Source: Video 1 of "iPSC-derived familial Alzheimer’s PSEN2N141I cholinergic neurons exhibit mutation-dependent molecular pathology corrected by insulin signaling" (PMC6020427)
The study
The authors make basal forebrain cholinergic neurons from human induced pluripotent stem cells. The lines come from unaffected controls, carriers of the familial Alzheimer's mutation PSEN2 N141I, and CRISPR/Cas9-corrected versions of the carrier lines. They test insulin signalling, amyloid β and calcium in these cells.

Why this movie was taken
It accompanies the plate-reader calcium recordings and looks at individual cells. Cells were deprived of insulin for 24 h and loaded with the calcium dye Fluo-4 (brighter when calcium rises). According to the methods, coverslips were filmed on an upright microscope with a cooled CCD camera at 2 Hz, at room temperature: 180 s of baseline, then 1000 ng/ml insulin by whole-chamber perfusion for 420 s. The colours appear to be an intensity scale, from dark blue (low) to green, yellow and white (high); no key is given. Single panel; printed clock from 0 to 582 s. The caption does not give the cell line, and no insulin mark or scale bar is seen in the two frames checked.

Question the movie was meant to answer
Does Fluo-4 fluorescence in individual cells change over the recording, before or after insulin is applied, and if so when and in which cells?

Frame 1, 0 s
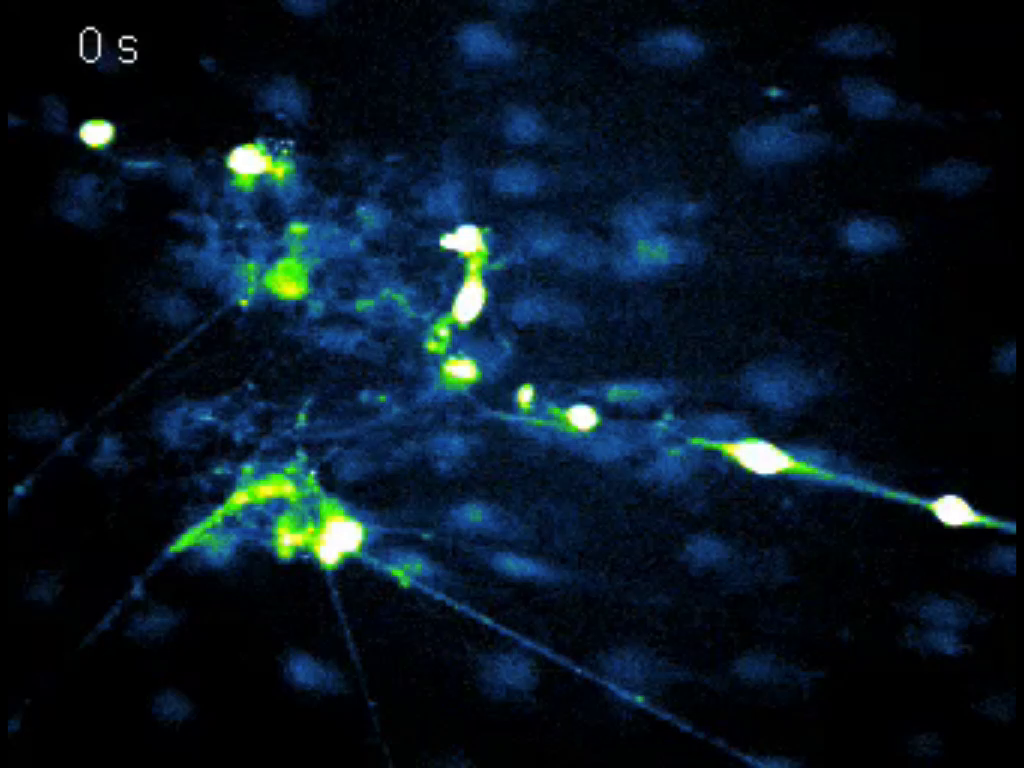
The culture contains iPSC-derived neurons, intended to be basal forebrain cholinergic cells. Neurons normally keep resting cytosolic calcium near 100 nM by pumping it out across the plasma membrane and into the ER; it rises when voltage-gated channels open during firing or when ER stores release through IP3 or ryanodine receptors. In other neurons, insulin receptors act through PI3K–Akt and can alter channels and store release. Presenilin 2, mutated in the carrier lines, sits largely in ER membranes and has been linked to ER calcium handling. The experiment asks whether insulin, after 24 h without it, shifts calcium in single cells.

By the protocol, this is the start of the insulin-free baseline. A minority of cells carry strong Fluo-4 signal: compact somata, some clustered, some spindle-shaped and strung along a shared process, with long, thin neurites leaving the clusters. Around them lie many dim, broad ovals, probably flatter cells such as progenitors or glia-like cells, or neurons out of focus.

Fluo-4 is not ratiometric, so the bright somata may have high calcium, more dye or greater thickness; small round ones could be stressed or dying. Several are at the top of the scale, where further rises would be hidden. One frame cannot show activity.

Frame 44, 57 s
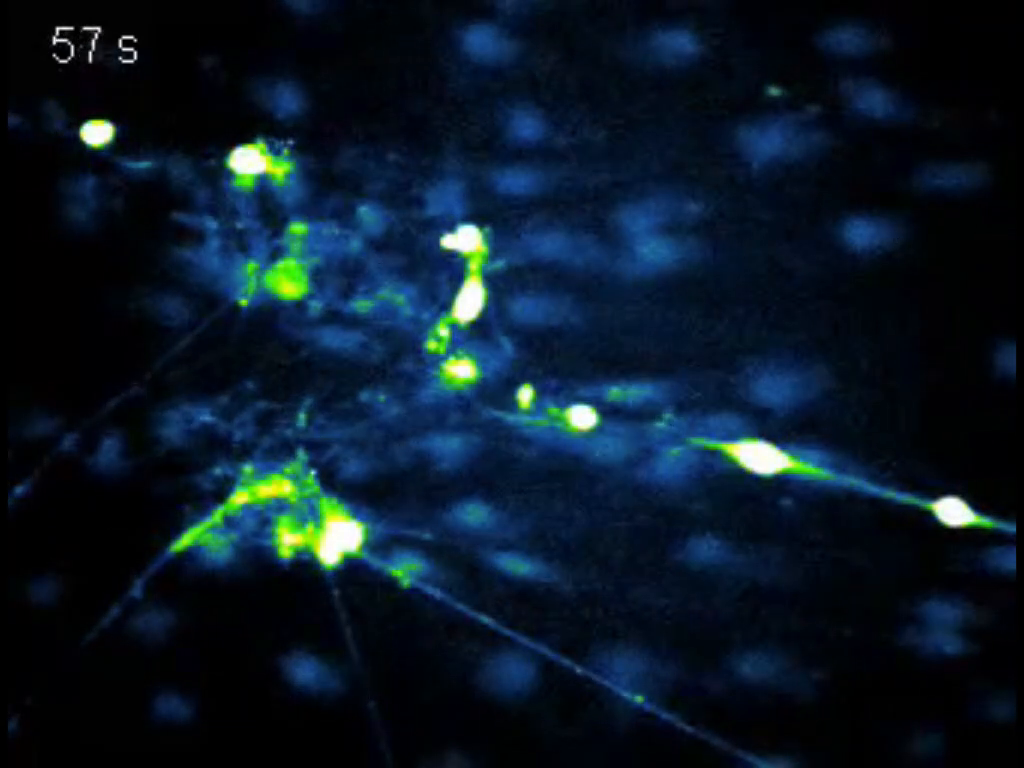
The cells hold a steady resting state through this first minute, which by the protocol is still insulin-free baseline. The most informative cells are those below the top of the scale: the mid-intensity soma in the upper cluster, the arched processes of the lower cluster and the long neurites all keep nearly the same Fluo-4 signal. Calcium entry and release are therefore probably balanced by extrusion and ER uptake, with no sustained or culture-wide rise.

The bright somata stay bright, so their signal at the start was not a brief firing transient, which would normally decay within seconds. Persistent high calcium, heavy dye loading or cell thickness remain possible, and saturation could hide fluctuations. These cells also keep their outlines and dye, so none visibly ruptures.

Only one dim oval, to the side of the upper chain, stands out: it swells slightly from about 30 s, is highest near 40 s and settles back by about 50 s. That is too slow for a spike and could be a small spontaneous release, so this cell may not be fully quiet without insulin. Sub-second spikes could still be missed, so electrical silence is not established.

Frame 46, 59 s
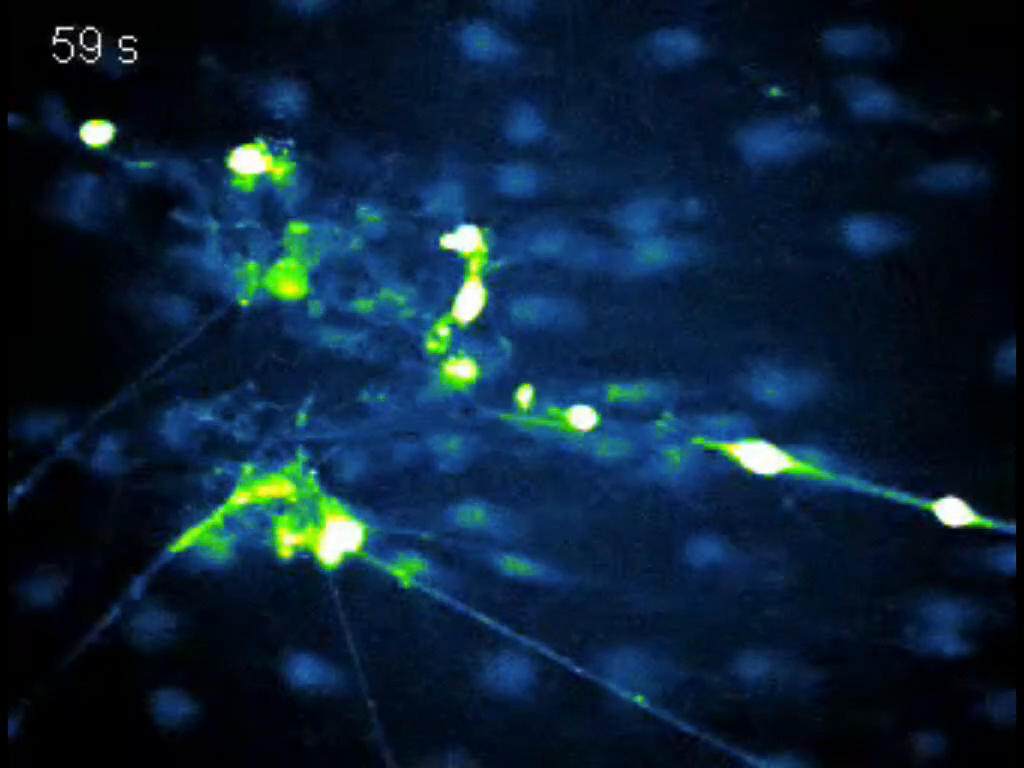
The cells show no clear calcium event of their own over these two seconds, still within the insulin-free baseline by the protocol. The Fluo-4 signal lifts slightly across much of the culture, in the neurites and several dim ovals, but also in the spaces between cells. Because those spaces brighten too, a shift in illumination, background or video compression is the likelier cause than calcium entering every cell at once.

A synchronous network burst is a weaker alternative: shared synaptic drive would open voltage-gated calcium channels in many neurons together, and out-of-focus processes could add haze. It should, however, lift responding somata and neurites well above their surroundings. The mid-intensity soma in the upper cluster stays nearly unchanged, and no rise visibly spreads from cell to cell. The saturated somata cannot settle the matter. Whether the lift decays like a transient or persists as an offset would help separate these explanations.

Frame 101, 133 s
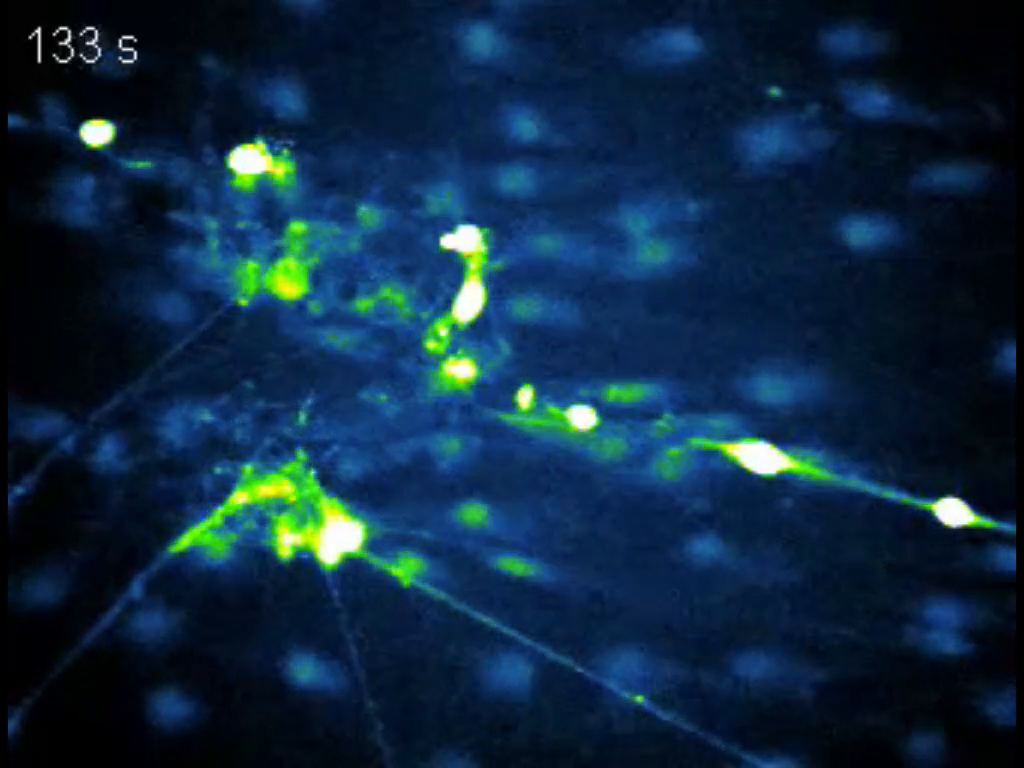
A few of the dim oval cells drift slowly upward in Fluo-4 signal, while most of the culture stays at rest. By the protocol this is still before insulin. The clearest are the ovals beside the lower cluster and a few near the chain of bright somata. They creep up by as much as about a quarter relative to their surroundings and are still climbing at 133 s, while many ovals farther away hardly change.

A rise this slow, with no sharp onset or decay, does not look like firing. It could be a small shift in resting calcium, with slightly more entry or store leak than extrusion. Continued de-esterification of the dye or a slight focus drift, since some ovals also look more compact, could do the same.

The mid-intensity upper soma gains at most a little, and the neurites and arched processes hold steady. The general lift that began near 58 s finishes within a few seconds and then persists as an offset shared by cells and gaps, which further weakens the network-burst idea. This creeping baseline means that a slow rise after insulin could not automatically be credited to insulin.

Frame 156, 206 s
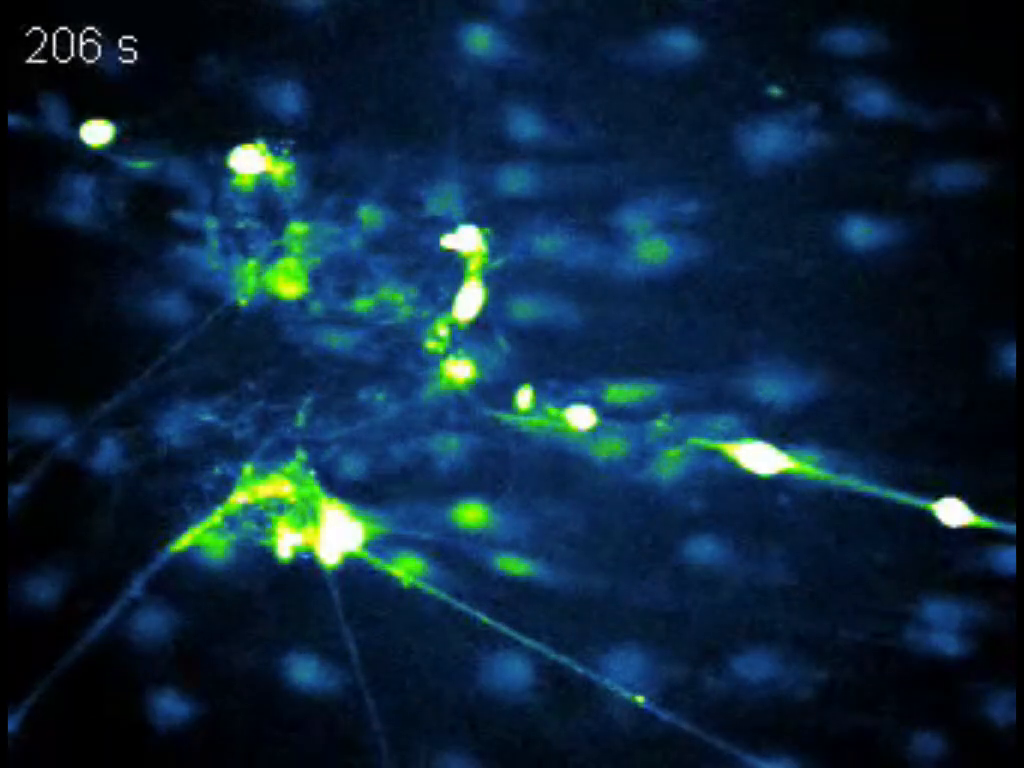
The lower cluster now produces the first distinct rises in Fluo-4. Its large saturated soma had been enlarging its brightest area slowly since about 60 s, which is the earlier drift. From about 185 s it enlarges much faster, gaining roughly a quarter by 200 s, and the small soma beside it brightens at the same time. Other saturated somata do not enlarge like this, so calcium probably rose in these two cells, although saturation hides how far.

One dim oval just beside the cluster follows: it lifts a little from about 190 s and is clearly brighter by 206 s, while the neighbouring oval nearer the long neurite barely changes. Rises confined to a few cells are hard to blame on illumination; store release or entry is likelier.

By the protocol, insulin perfusion began at about 180 s, so onsets within 5 to 25 s fit a response, but reaction to flow or spontaneous activity would look the same. The oval to the side of the upper chain had been brightening slowly before insulin was due. The upper mid-intensity soma and most distant ovals stay near rest, so no culture-wide insulin response is visible yet.

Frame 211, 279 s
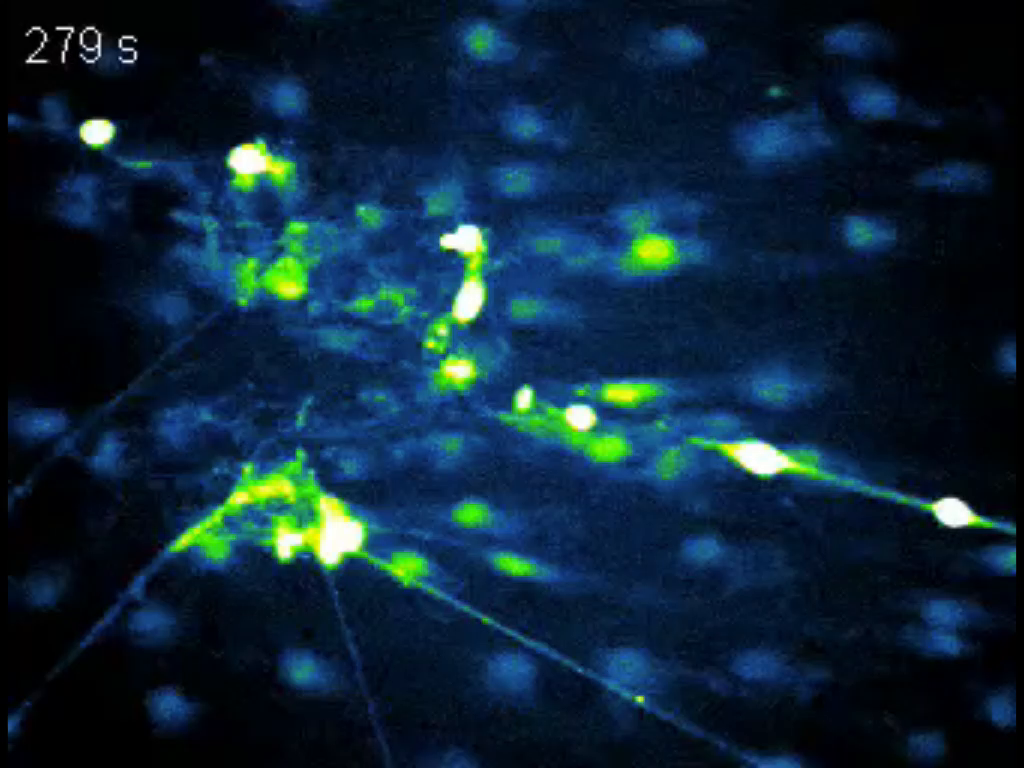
Individual oval cells are now producing slow, separately timed calcium rises while most of the culture stays at rest. The oval beside the lower cluster peaks in Fluo-4 at about 217 s and then dims, half-recovering by about 255 s, so its rise was a transient that extrusion and ER uptake probably reversed. The large soma of the lower cluster recovers over a similar time. Later, the oval to the side of the upper chain and an elongated one by the lower chain climb together from about 242 s, peak near 267 s and begin to fall by 279 s. A third, just below that chain, brightens more modestly and more slowly.

Rises lasting tens of seconds are too slow for single spikes. They resemble IP3-driven store release in glia or progenitors, though sustained bursting in immature neurons could look similar. No wave visibly links the two later cells.

The upper mid-intensity soma takes a smaller part: its signal swells by roughly a seventh near 237 s and falls back by about 275 s. Most distant ovals change little. All this follows the scheduled insulin start, but the delays differ. Insulin may recruit a responsive subset; spontaneous activity or a flow effect remains possible.

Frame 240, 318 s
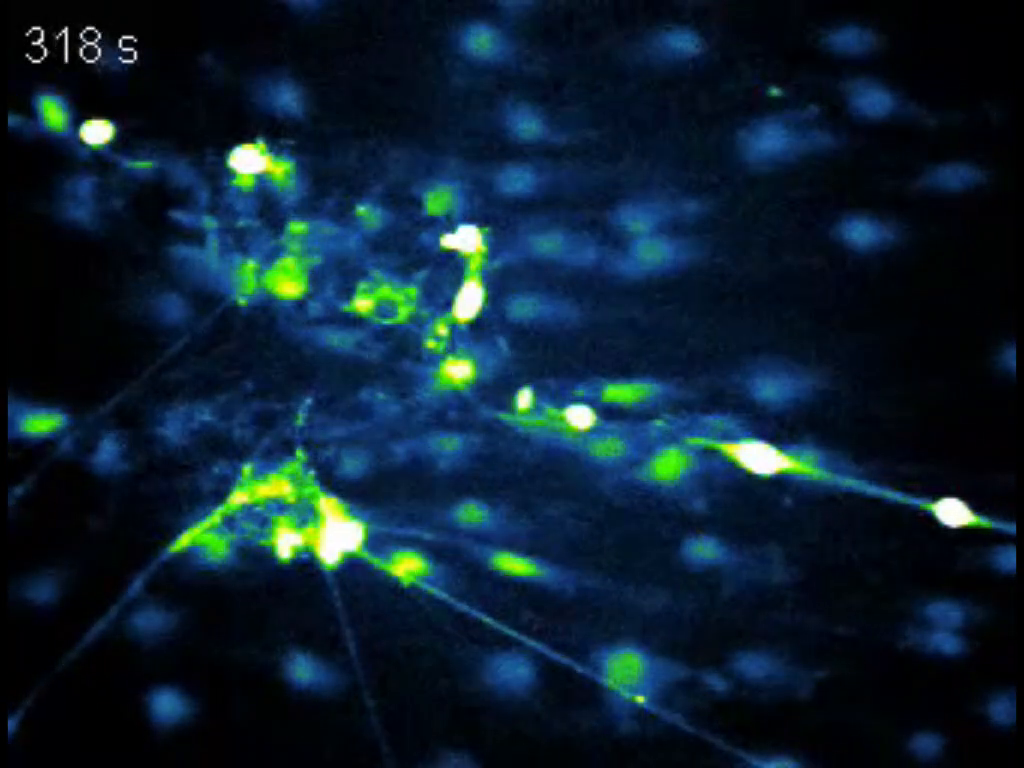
Calcium activity is now reaching more cells, with new rises starting as earlier ones end. The oval beside the upper chain returns nearly to rest by about 305 s, and the cell below the lower chain also fades, so extrusion and ER uptake probably restored their calcium. The elongated cell there recovers only partly.

Meanwhile an oval at the culture's far edge brightens by 293 s, a ring-like structure by the upper chain by 298 s, and an oval beside the far part of the long neurite over 298–311 s. The two ovals nearest the lower cluster, which had crept up since baseline, now climb faster and peak at about 305 and 314 s. A cell next to the outermost bright soma rises abruptly between 305 and 311 s. The spaces between cells darken slightly meanwhile, which argues against an illumination artefact.

Near the lower chain, one cell climbs as its neighbour falls, perhaps through local signalling, but the other onsets are scattered and trace no wave. Staggered store release in individual cells fits best. More cells are active than during baseline, which is compatible with delayed insulin recruitment, but without a vehicle control flow or spontaneous activity remains possible.

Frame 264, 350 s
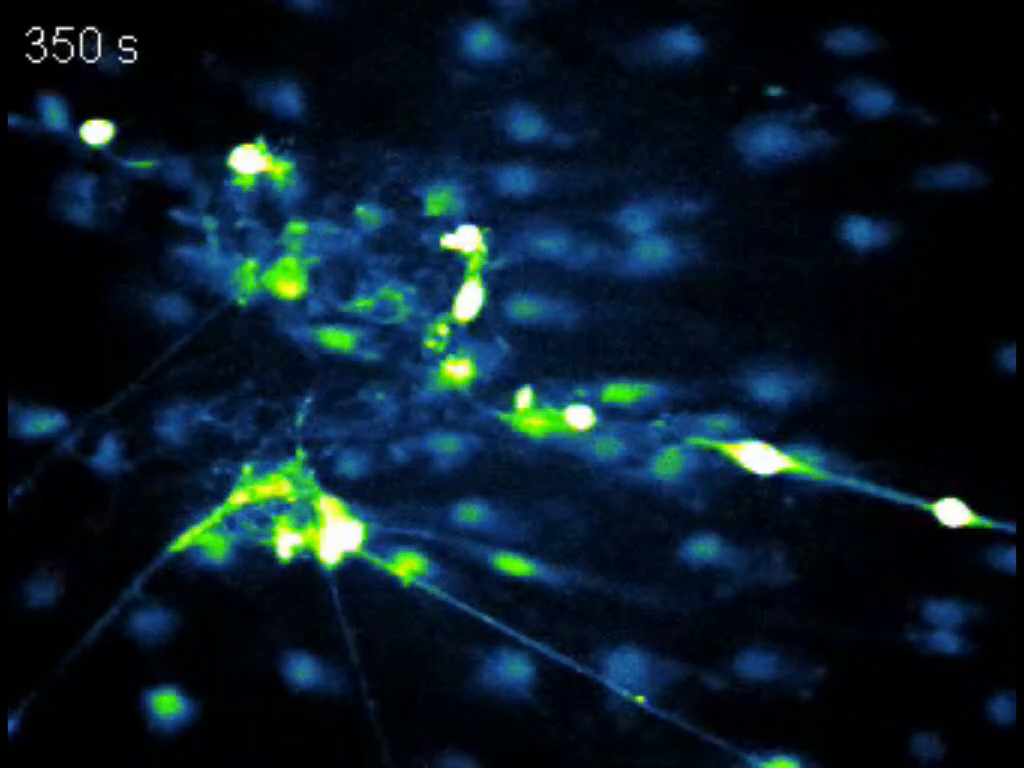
Calcium transients keep turning over from cell to cell: those active at 318 s recover as a new group rises. The oval beside the far part of the long neurite returns to rest by about 334 s, the far-edge oval dims and the ring-like structure is back at rest by 350 s; the cell next to the outermost bright soma has about a third of its rise left. Most of these elevations lasted roughly 30–50 s at half height, so extrusion and ER uptake still clear calcium effectively.

By 334 s an isolated oval below the lower cluster and a cell at the far end of the long neurite have brightened. A cell between two bright somata of the lower chain climbs from about 339 s, and an oval below the ring by 345 s. Two of these lie near fading cells, so local signalling is possible, but the isolated oval has no active neighbour and no wave is visible. Asynchronous store release still fits best.

The mid-intensity upper soma remains steady, so activity is confined to a subset. Insulin may sustain it, but these frames cannot separate that from spontaneous activity or flow.

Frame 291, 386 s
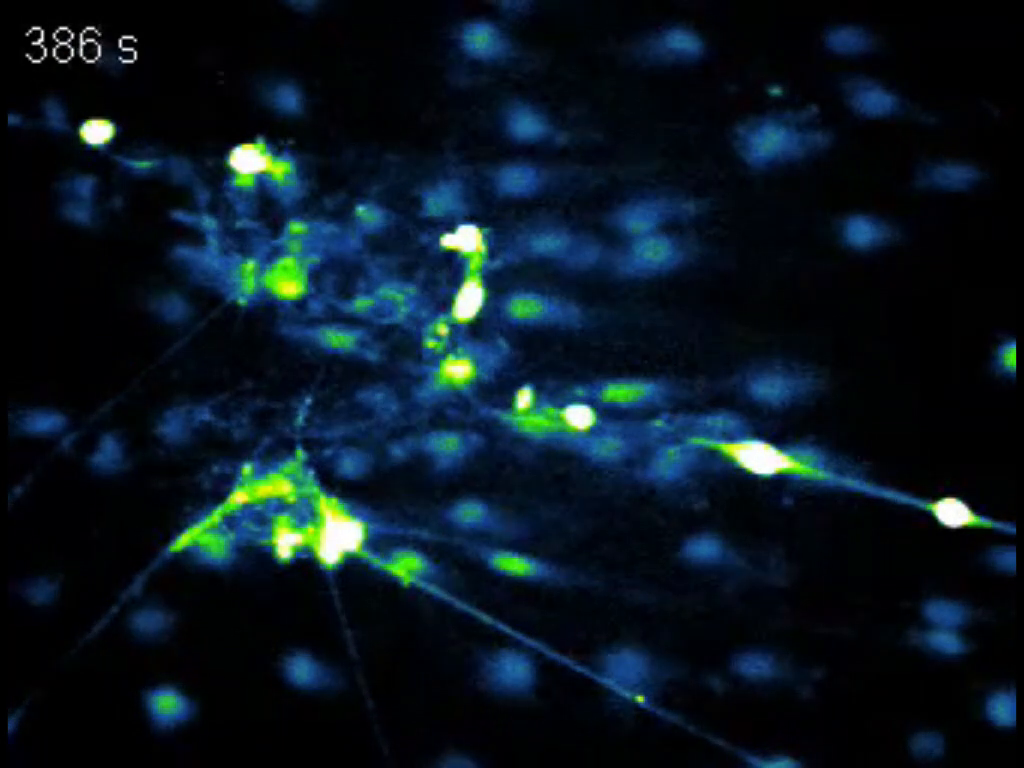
Calcium clearance now outpaces new rises, so more cells are recovering than becoming active. An oval by the top of the upper chain fades over much of this interval, and the cell at the far end of the long neurite is near rest by 386 s. Others are slower: the cell between the two bright somata of the lower chain peaks at about 356 s, is still high at 367 s and has only about half recovered by 386 s, as has the oval below the ring. The isolated oval below the lower cluster also declines only partly. Slower recovery probably reflects longer release or entry, or weaker extrusion and ER uptake.

Two scattered cells start up: an oval beside the middle of the upper chain climbs gradually, most clearly after about 367 s, and one at the culture's far edge jumps between about 365 and 375 s. They are far apart with no wave between them, which again favours independent store release.

The upper mid-intensity soma stays nearly steady. Slight general dimming may exaggerate some declines, but not these opposing changes. Waning insulin recruitment and ordinary spontaneous fluctuation both remain possible.

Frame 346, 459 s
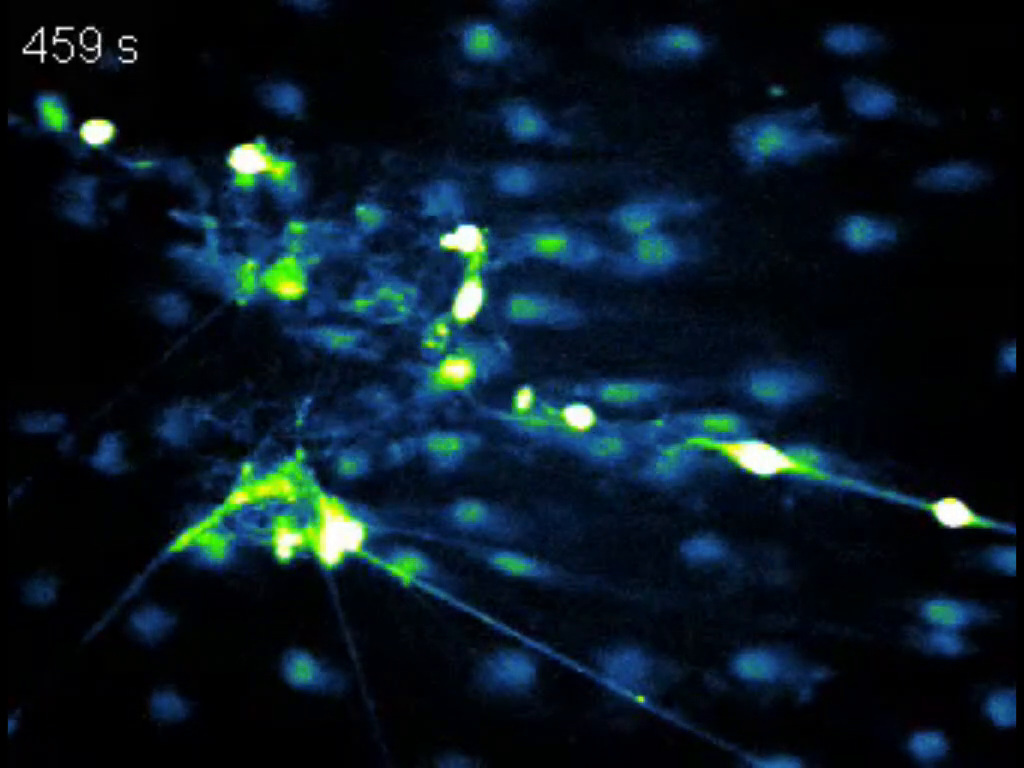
Calcium activity has rebounded, with a new and partly clustered group of cells rising together. Two neighbouring ovals well beyond the upper chain and a broad, branched cell farther off begin brightening at about 398 s and peak near 413–425 s. An oval beside the top of the chain and another along the lower chain follow, peaking near 435 s. Most are falling by 459 s, again giving transients of tens of seconds.

A compact soma joins in: the lowest bright soma of the upper chain, which is below the top of the scale over most of its area, peaks at about 426 s and has half recovered by about 460 s. So the compact, bright population can also produce slow calcium transients.

The close timing suggests shared input or coupling, perhaps through gap junctions or released ATP, but quiet ovals between them argue against a simple wave. The cell next to the outermost bright soma, active near 319 s, fires two more transients: one peaks at 415 s and falls to about half by 440 s, and another peaks near 455 s. This cycling fits IP3-driven release and refilling.

The isolated oval below the lower cluster returns to rest by about 420 s. The upper mid-intensity soma remains steady. Insulin's role remains unresolved.

